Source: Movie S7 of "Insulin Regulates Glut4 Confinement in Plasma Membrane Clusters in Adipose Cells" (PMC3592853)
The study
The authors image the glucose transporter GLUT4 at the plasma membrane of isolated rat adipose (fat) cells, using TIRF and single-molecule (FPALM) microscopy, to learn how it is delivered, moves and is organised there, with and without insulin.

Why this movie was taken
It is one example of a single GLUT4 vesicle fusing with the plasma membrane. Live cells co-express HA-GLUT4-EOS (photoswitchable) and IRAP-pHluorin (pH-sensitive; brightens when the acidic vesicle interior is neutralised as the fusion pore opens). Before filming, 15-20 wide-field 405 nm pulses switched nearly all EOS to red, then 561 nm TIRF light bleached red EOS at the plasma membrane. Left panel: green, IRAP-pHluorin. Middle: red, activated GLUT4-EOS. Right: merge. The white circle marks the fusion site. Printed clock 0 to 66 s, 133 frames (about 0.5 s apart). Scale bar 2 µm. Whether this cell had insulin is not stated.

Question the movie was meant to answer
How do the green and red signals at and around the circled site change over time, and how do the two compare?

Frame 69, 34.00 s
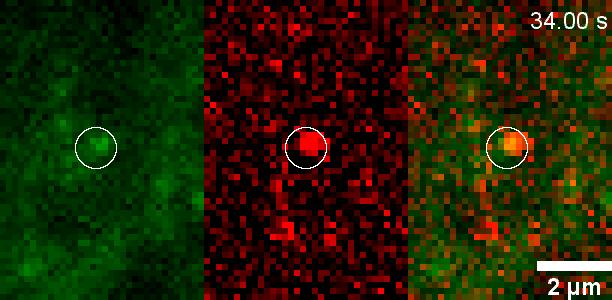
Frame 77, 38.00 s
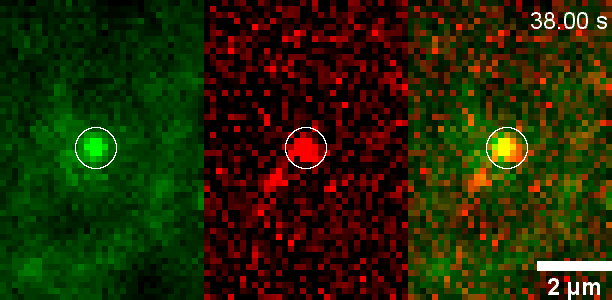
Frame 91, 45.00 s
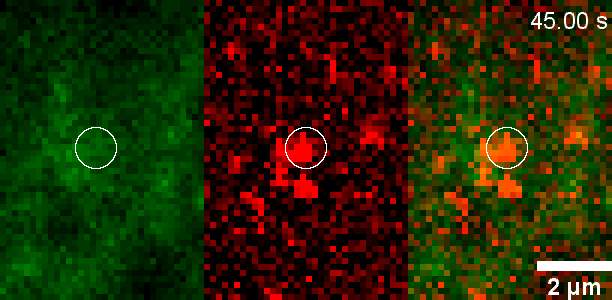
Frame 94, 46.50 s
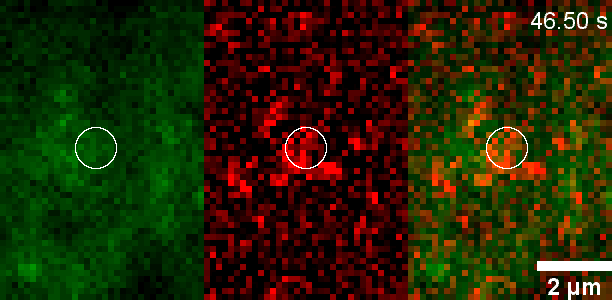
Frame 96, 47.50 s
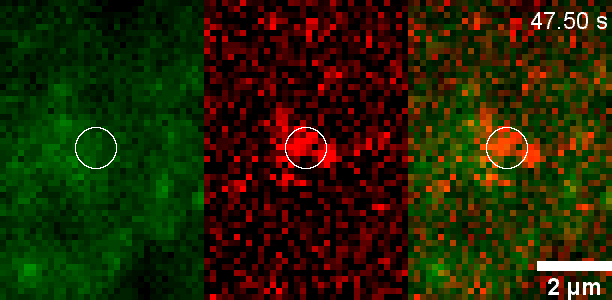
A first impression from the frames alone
IRAP leaves the fused vesicle seconds before GLUT4 spreads. Seen: IRAP-pHluorin brightens at 34.0-34.5 s, a halo appears from 36 s, and most central signal is gone by 42.5 s. GLUT4-EOS stays compact until about 41 s, then spreads, leaving a strong core. If both cargoes were free in one membrane and met one open neck, they should leave nearly together. Inference: GLUT4 is clustered or held back while IRAP passes. Alternatively, display saturation hides early GLUT4 loss, or reacidification exaggerates IRAP loss. A cargo-selective delay differs from simple full release and from simple retention. This is one event, with insulin state unknown.

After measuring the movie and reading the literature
GLUT4 spreads seconds after IRAP in one fusion
In the one fat-cell vesicle fusion filmed here, IRAP began spreading into the cell surface about 2.5 to 5 seconds before GLUT4 did, a staggered release that the source paper already reports and plots, though its text gives a shorter delay.

The question was whether two proteins from one fusing vesicle, IRAP and GLUT4, leave it together. In the one dispersal event filmed, they do not spread together. Why could not be tested: there is no tag swap, pH switch, unclipped data or stated insulin condition.

A GLUT4 spot arrives at 15-15.5 s and stays at the site for about 19 s. IRAP-pHluorin flashes at 34.0-34.5 s. From 36.0 s green appears 0.64-0.96 µm away, with weaker green to about 1.3 µm. Quenching or bleaching cannot make that halo, so some IRAP has entered the surrounding membrane. Central green halves at about 40.5 s, from a clipped peak.

Red broadens near the core at 38.5 s and further out at 41.0 s, then splits into spots. The clipped core cannot reveal early loss, but the outer ring can. When an IRAP-like spread was added to real red noise, it was found before 39.5 s in all 2000 trials; the predicted gain was 16±3 and the measured gain at most 2. Three results cut the other way. Close to the core, red showed no deficit against the IRAP-like prediction. The red outer baseline is unstable. An old red spot to the lower left brightens modestly, so a few early escapers may be hidden there; leaving that quadrant out keeps the result. GLUT4 also starts to broaden while much IRAP is still central, so the releases overlap.

In the only comparable movie, S8, IRAP largely falls within about a second while GLUT4 stays, although some green remains for 20 s. Delayed spreading was not seen there: 0 of 1.

The favoured cause, an inference, is that GLUT4 is briefly held at the site and then let go. A neck that widens in two steps would look the same. Chance among few labelled molecules is harder to sustain with seven (about 3%) but easy with three (about 23%).

The paper already has this. It says GLUT4 release is coincident or 'shortly delayed (0.5-1.5 s)', citing this movie, and that IRAP always leaves. Figure 6a plots green back at baseline while red persists two to three seconds more. What remains is size: 2.5-5 s on the movie clock. The legend's 200 ms and the movie's 0.5 s intervals disagree, and I could not align plot with movie, so a labelling difference is as plausible as a long hold. The observation is sound but is the authors' own result, and of low interest.

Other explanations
(1) Clipping hides early GLUT4 loss: the core is clipped, but the outer ring is mostly unclipped, and an IRAP-like spread injected there is always found before 39.5 s. 0.05. (2) Reacidification or bleaching fakes IRAP loss: seen green halo from 36 s to about 1.3 µm rules it out as sole cause; it may add to central loss. 0.05. (3) Few labelled GLUT4 molecules stay in by chance: Fig 6a circles about 7 spots. Using green occupancy beyond 0.64 µm at 39.5 s, chance that none has left is about 0.23 for 3 molecules, 0.09 for 5, 0.034 for 7, 0.008 for 10 (simple independent-molecule estimate with an approximate blur correction; true number unknown). 0.15. (4) A neck that widens in two steps, passing IRAP first and the tandem-dimer-tagged GLUT4 at 38.5-41 s, with no GLUT4 clustering: not separable here. 0.3, and may coexist with the best explanation. (5) A second unfused red vesicle at the site: red lies about 1 px from green around the flash and spots leave from the site. Not excluded. 0.05.

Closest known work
Nearest: PMC3592853 (source, opened): same probes, same event type, same direction of delay stated and plotted; only the size differs, and that rests on an uncertain clock, so nothing is left as securely new. PMC10600063 (review, opened at passages): reviews fusion-with-release and fusion-with-retention; passages read do not mention an IRAP-GLUT4 lag. PMC9708847 (opened at passages): insulin disperses GLUT4 but not transferrin receptor, by dSTORM; cargo-specific but not single-fusion timing. PMC4598626 (opened at passages): newly exocytosed synaptic vesicle proteins spread within seconds, then are confined; neurons, not a two-cargo lag. PMC5525284 (abstract only): models release rate and diffusion of a membrane cargo after fusion.

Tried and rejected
Saturation as the cause (outer ring and injection control). Merge panel as less clipped data: identical scaling. Older lower-left spot as a mask or false source: quadrant left out, result kept. Small-number chance: weakened, not removed. Matching Fig 6a to the movie by time stretching: inconclusive, best summed correlations 1.2-1.3 over stretches 0.8-1.8. Near-ring deficit of red at 36-39.5 s: tested and not found.

